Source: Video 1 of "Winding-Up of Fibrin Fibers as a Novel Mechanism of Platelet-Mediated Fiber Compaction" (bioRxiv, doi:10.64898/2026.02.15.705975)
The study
The authors use human platelets and fluorescent fibrin to ask how platelets handle and rearrange fibrin fibers, in retracting plasma clots and in a simplified assay on a flat surface.

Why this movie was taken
It is the live view of fibrin in an unconstrained clot, in a well coated with Pluronic so the clot does not attach to the walls. Platelet-rich plasma (1×10^8 platelets per ml, 50% plasma/50% PBS, a few erythrocytes added) was spiked with fibrinogen-Alexa 488, and thrombin was added just before imaging. Only fibrin(ogen) is labelled; platelets carry no dye. Main panel: 3D rendering of the confocal stack, coloured by depth (scale at lower left, violet 0 µm to red 30 µm), so colour means height, not a different marker. Upper right: projection along z of the same fibrin signal in green; this inset is absent from the last frame. Stacks of 61 planes, 0.5 µm apart, were taken 100 µm above the well bottom, 100 time points about 12.5 s apart; printed clock 00:00 to 20:27 min. Scale bars 10 µm.

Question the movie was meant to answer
Does the distribution of fibrin in the imaged volume change over time after thrombin addition, and if so how, when and where?

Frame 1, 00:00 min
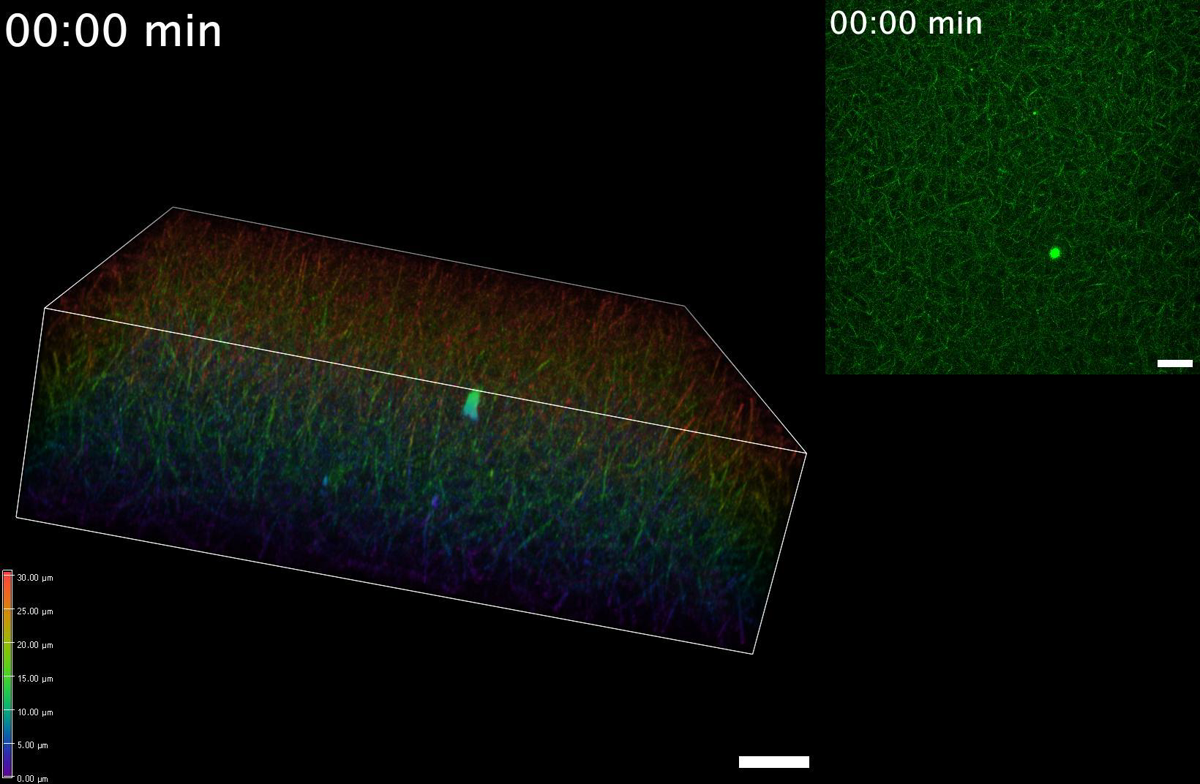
Thrombin has already turned much of the soluble fibrinogen in this plasma into a fibrin gel. It clips fibrinopeptides from fibrinogen, and the resulting monomers assemble into protofibrils that bundle into branching fibers. At clock zero, fine fibers already fill the imaged volume from bottom to top, pointing in all directions in the projection with small, similar pores between them. Their upright look in the 3D view probably owes much to axial blur.

The other active part is invisible here: unlabelled platelets, which should be scattered through the mesh. Thrombin also activates platelets through PAR receptors. From other work, activated platelets bind fibrin through integrin αIIbβ3, extend protrusions and pull on fibers with actomyosin, which shrinks and stiffens a clot. With no wall attachment to resist it, this clot is free to contract, so the movie asks whether and where that pulling redistributes fibrin.

So far the network shows no clear sign of traction: no dense patches, no fibers converging on common centers, no cleared gaps. The one strong exception, a round body about 3 µm across at mid-depth, could be a fibrin(ogen) aggregate or a platelet coated with or containing labelled fibrinogen; a single label cannot tell. This nearly uniform mesh is the baseline.

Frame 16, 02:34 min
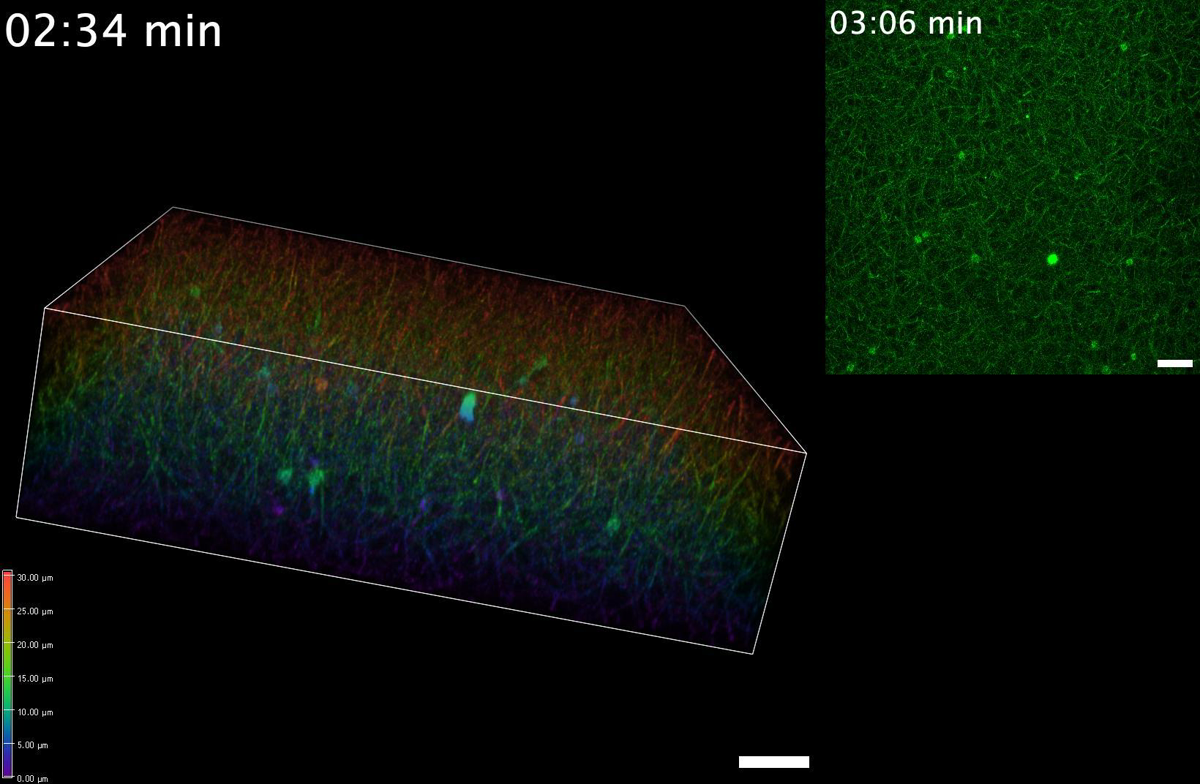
Fibrin(ogen) is now gathering at discrete points, probably individual platelets that thrombin has activated. Within the first minute faint patches appear. They brighten in place, by roughly 40%, while others join them at different depths, until about 14 compact spots roughly 2 µm across dot the projection, a few of them ring-like. Their size fits platelets. Their number is under half of the roughly 36 this platelet concentration predicts for the imaged volume, so probably only some platelets have gathered detectable fibrin.

Activated αIIbβ3 could be capturing labelled fibrin(ogen) on the platelet surface, or platelets could be reeling in nearby fibers; with platelets unlabelled, the movie cannot yet separate these. The mesh between spots remains continuous, without clear gaps or obvious radial convergence, so accumulation is local so far. The mesh, the original bright body and a smaller speck all shift sideways by about 2 µm, but not in quite the same direction. That fits slight deformation of a moving clot better than pure stage drift. Because the body was bright from the start, it need not share the origin of the new spots.

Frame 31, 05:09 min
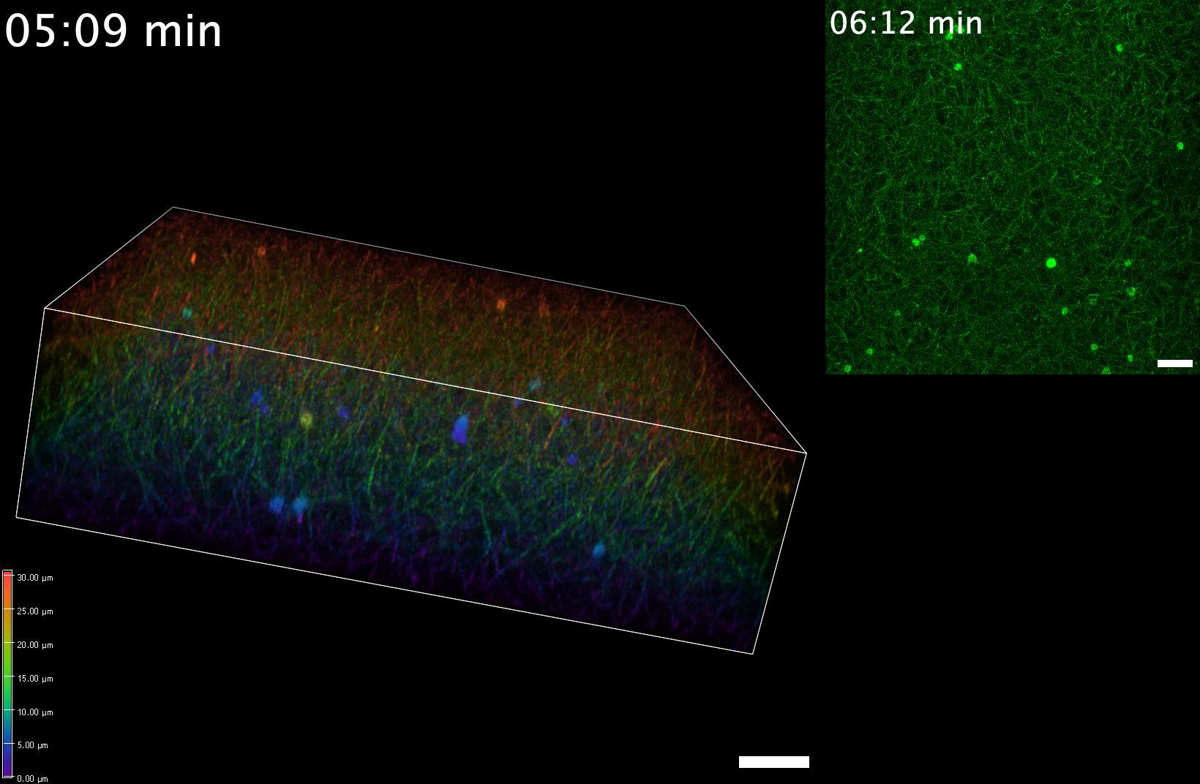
The clot now appears to move as one connected body, sinking through the imaged volume while fibrin stays concentrated at the presumed platelets. The original bright body, the neighbouring pair and a higher spot each descend by about 5 µm, roughly 2 µm/min, with only about 1 µm of sideways movement. Because spots at different heights nearly keep their spacing, this is mostly translation, with little local compression so far. An unanchored clot could settle or be drawn down by contraction elsewhere, but focus drift would look the same.

This transport also changes which spots are in view: the lowest leave through the bottom, while others enter from above. Their appearance there therefore need not mean new activation. Most persistent spots become brighter, consistent with continued fibrin(ogen) capture or reeling-in by platelets. In the projection a short, faint strand comes into view between two neighbouring spots about 8.5 µm apart, perhaps the first fiber drawn taut between platelets, though it may have entered from above with them. The mesh elsewhere still shows no clear gaps.

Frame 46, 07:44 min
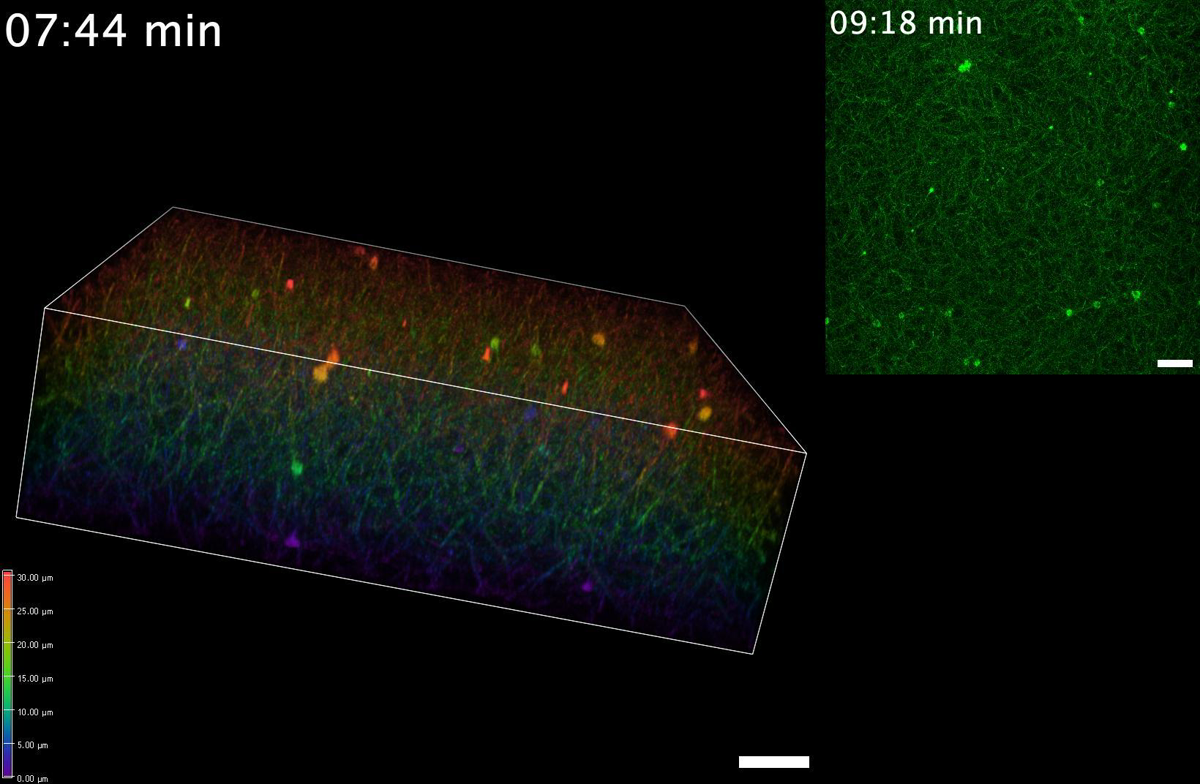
Platelets now appear to organize fibrin between sites as well as on themselves. In the projection, a thin strand gradually strengthens between two fibrin-rich sites about 12 µm apart, from hardly distinct to about a third brighter than the mesh beside it, while the shorter strand to the next neighbour persists. The sites do not measurably approach, so opposing pull that aligns or bundles fibers is a probable cause but is not seen directly.

The clot keeps travelling downward as a connected network, and it speeds up: a spot first at about 17 µm sinks to about 10–11 µm, at nearly 3 µm/min on average and faster in the second half of the interval. Spots higher up descend by a similar amount, so this still looks mostly like translation, from settling, contraction elsewhere or focus drift.

The transport replaces the platelets under view. The original bright body sinks out through the bottom, so its loss is no evidence of dissolution. New spots enter from above already bright, showing that fibrin also concentrates at sites outside the first volume. One arrives as two adjoining lobes, possibly neighbouring platelets; they enter one after the other, so no merging is seen. Some spots look ring-like, suggesting fibrin around an unlabelled platelet.

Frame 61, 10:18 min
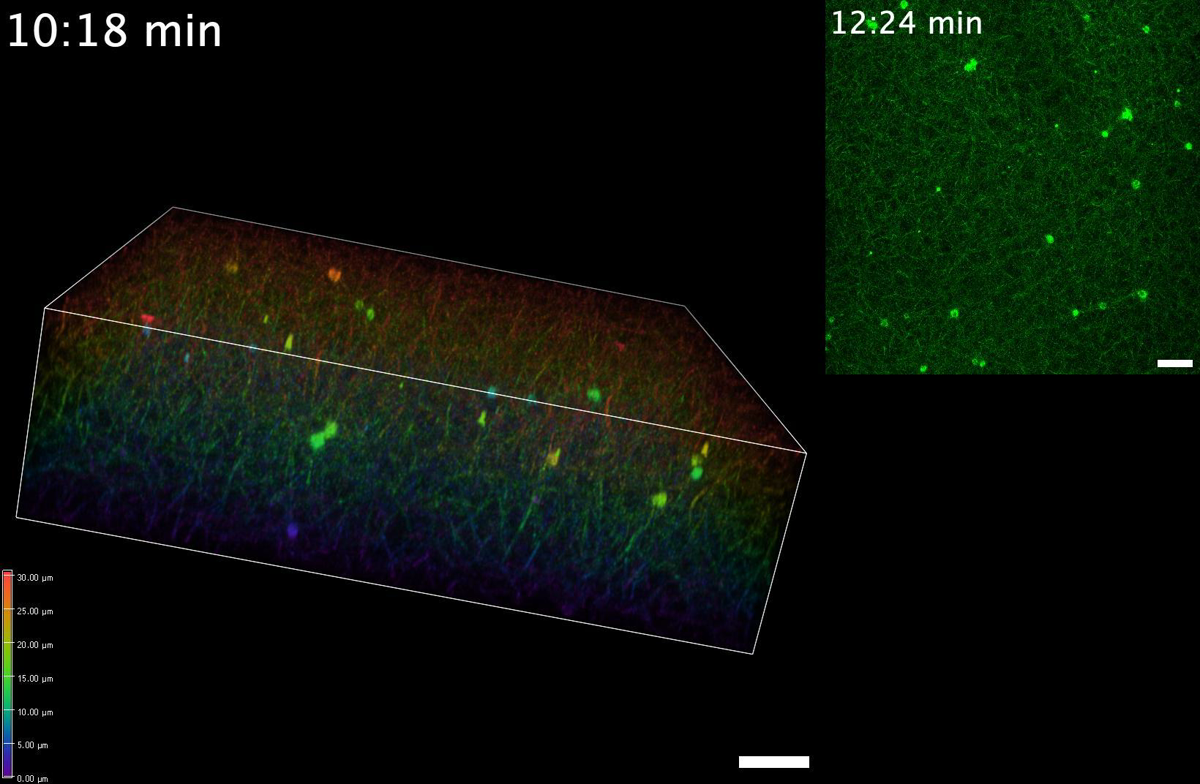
The fibrin strand between two presumed platelets about 12 µm apart is now well developed: in the projection it reaches about 1.5 times the brightness of the mesh beside it and then holds. The sites stay the same distance apart, while the shorter strand beside it spans a gap that narrows by only a few percent. Fibers are probably being aligned and bundled between platelets that pull against each other.

The clot is still descending as one connected body, now faster: the two-lobed site and a spot well below it each sink about 10 µm, or nearly 4 µm/min, up from about 3. An increasing speed would fit platelet contraction building elsewhere in this unanchored clot, but neither drift nor settling is excluded, since sites at different heights show no measurable change of spacing.

Within the volume, the presumed platelets are not visibly drawing together. Persistent fibrin spots and the mesh around them all shift sideways by the same 1.5–2 µm, and the two lobes remain distinct. Descent has replaced about a third of the volume, so the bright, partly irregular spots entering from above had concentrated fibrin before arrival. About half of the retained spots gain further signal, suggesting continued local accumulation.

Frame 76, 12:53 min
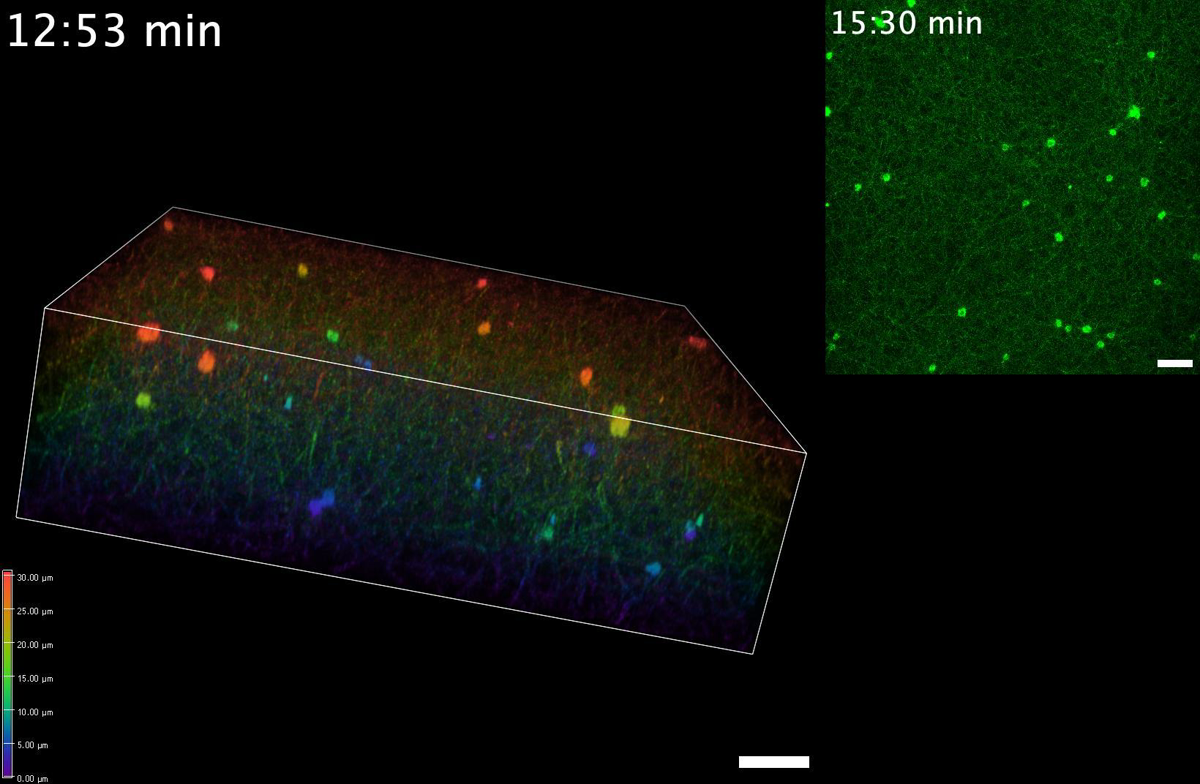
The clot now begins to compact vertically as well as sink. Sites high in the volume descend faster than low ones, so gaps between sites at different heights close by about 5% per minute, whereas sideways spacing changes by about 1% or less. Pure translation or focus drift would not do this, so contraction of this unanchored clot becomes more plausible; collapse under its own weight could also contribute. The two-lobed site, a spot near the right end and one high in the rear each sink about 10 µm, slightly over 4 µm/min, only a little faster than in the previous interval.

Fresh clot now fills roughly the upper third, bringing in several bright fibrin spots. One irregular, multi-lobed body exceeds the single-platelet sites and is probably a small platelet cluster sharing captured fibrin. It arrives already formed, so its assembly was not seen. Another large, star-shaped body is joined to a smaller neighbour by a short strand in the projection and bears short spikes of fibrin, as expected where platelets pull fibers inward. The mesh around these sites is not visibly cleared.

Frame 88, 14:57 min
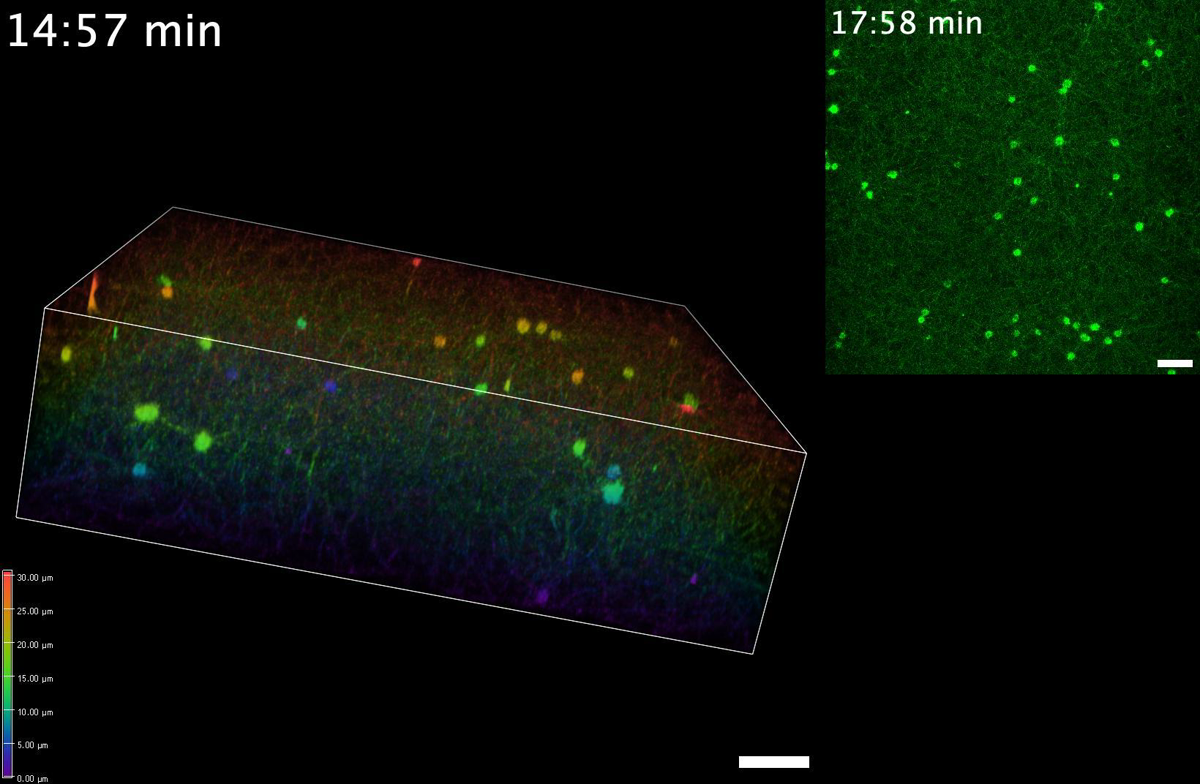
Platelets reorganize fibrin between sites in this layer too. A thin fibrin strand connects the probable platelet cluster to its large neighbour about 10 µm away. It is absent or very faint at first, distinct by about 13:55, and then persists as both bodies descend. Opposing pull through αIIbβ3 and actomyosin probably aligns and bundles fibers along this line. The bodies do not measurably approach, and because they began near the dim top of the volume, part of the strand's appearance may be improved detection.

The whole clot sinks faster, by about 10–11 µm at roughly 5 µm/min, and it compacts vertically as it goes. The cluster closes 15–20% of its gap to a spot beneath it. Other sites separated in height also draw together, at about 7% per minute, a shortening that perspective does not explain and focus drift would not cause. Sideways spacing stays almost unchanged, so the compaction is mainly along the vertical. Incoming clot brings many fibrin-rich sites, including a row of three and a drawn-out streak.

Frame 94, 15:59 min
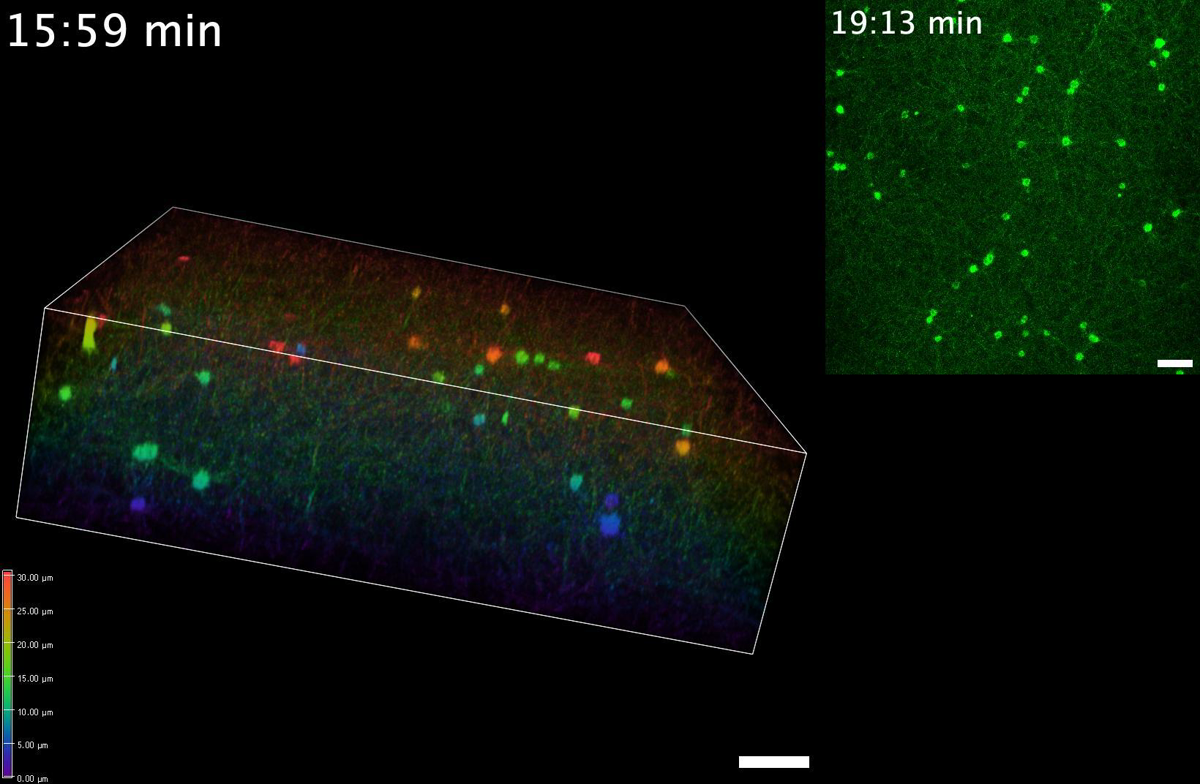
Platelet-linked fibrin still looks mechanically coupled, and the whole clot keeps sinking steadily by about 5–6 µm, near 5.5 µm/min. The strand between the probable platelet cluster and its neighbour persists well below the dim top of the volume, so it is not just an edge effect. Fibrin also extends faintly from the neighbour's far side. Yet the two bodies stay the same distance apart, so their pull, if present, is balanced by the surrounding mesh or too weak to shorten the strand. The later-timed projection shows that such links are not unique: thin strands run from one site to a double site and toward a neighbour on another side.

Vertical compaction continues: upper sites sink faster than lower ones across the volume, and gaps between heights close at about 7% per minute, as contraction would produce.

At least half a dozen fibrin-rich sites enter from above, including a close pair. In the projection, persistent spots and mesh shift together by about 2 µm without converging, so lateral contraction within the field remains undetected.

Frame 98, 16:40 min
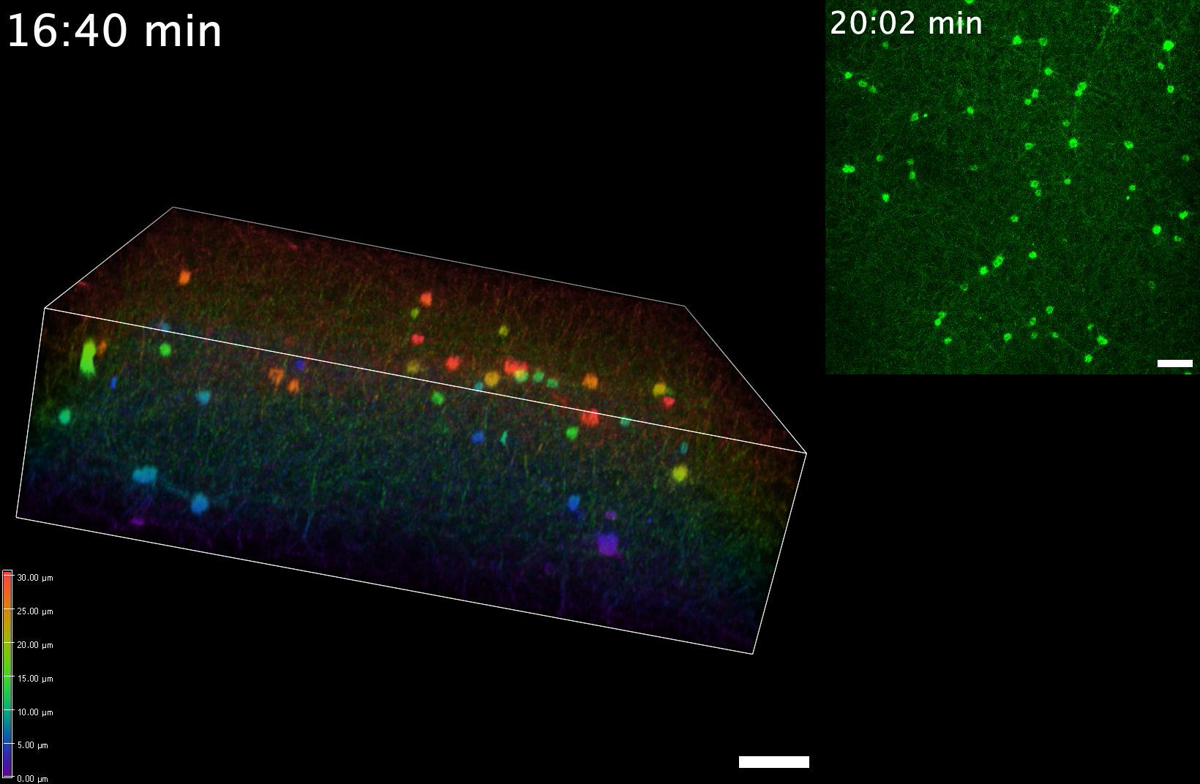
The clot keeps sinking as a connected network at about 5.5 µm/min, carrying platelet-linked fibrin without visible collapse around individual sites. The strand between the probable cluster and its neighbour persists into the lower quarter of the volume, still faintly continued on the neighbour's far side. Both bodies descend about 3.4 µm at constant spacing, as expected if any pull is balanced by the surrounding mesh.

Upper sites sink about 3.5–4 µm and lower ones about 3 µm. This continues the vertical compaction at a similar pace. The spot beneath the cluster is leaving the volume, so its gap is no longer a useful gauge.

About six fibrin-rich sites enter from above, several first as thin slices that then fill out: arrival, not formation. This is somewhat more than the starting platelet density predicts for such a layer, as compaction would give, though chance could too. A faint strand trails from one toward the row of three. Projected spots shift together by 2–3 µm, without clear convergence.

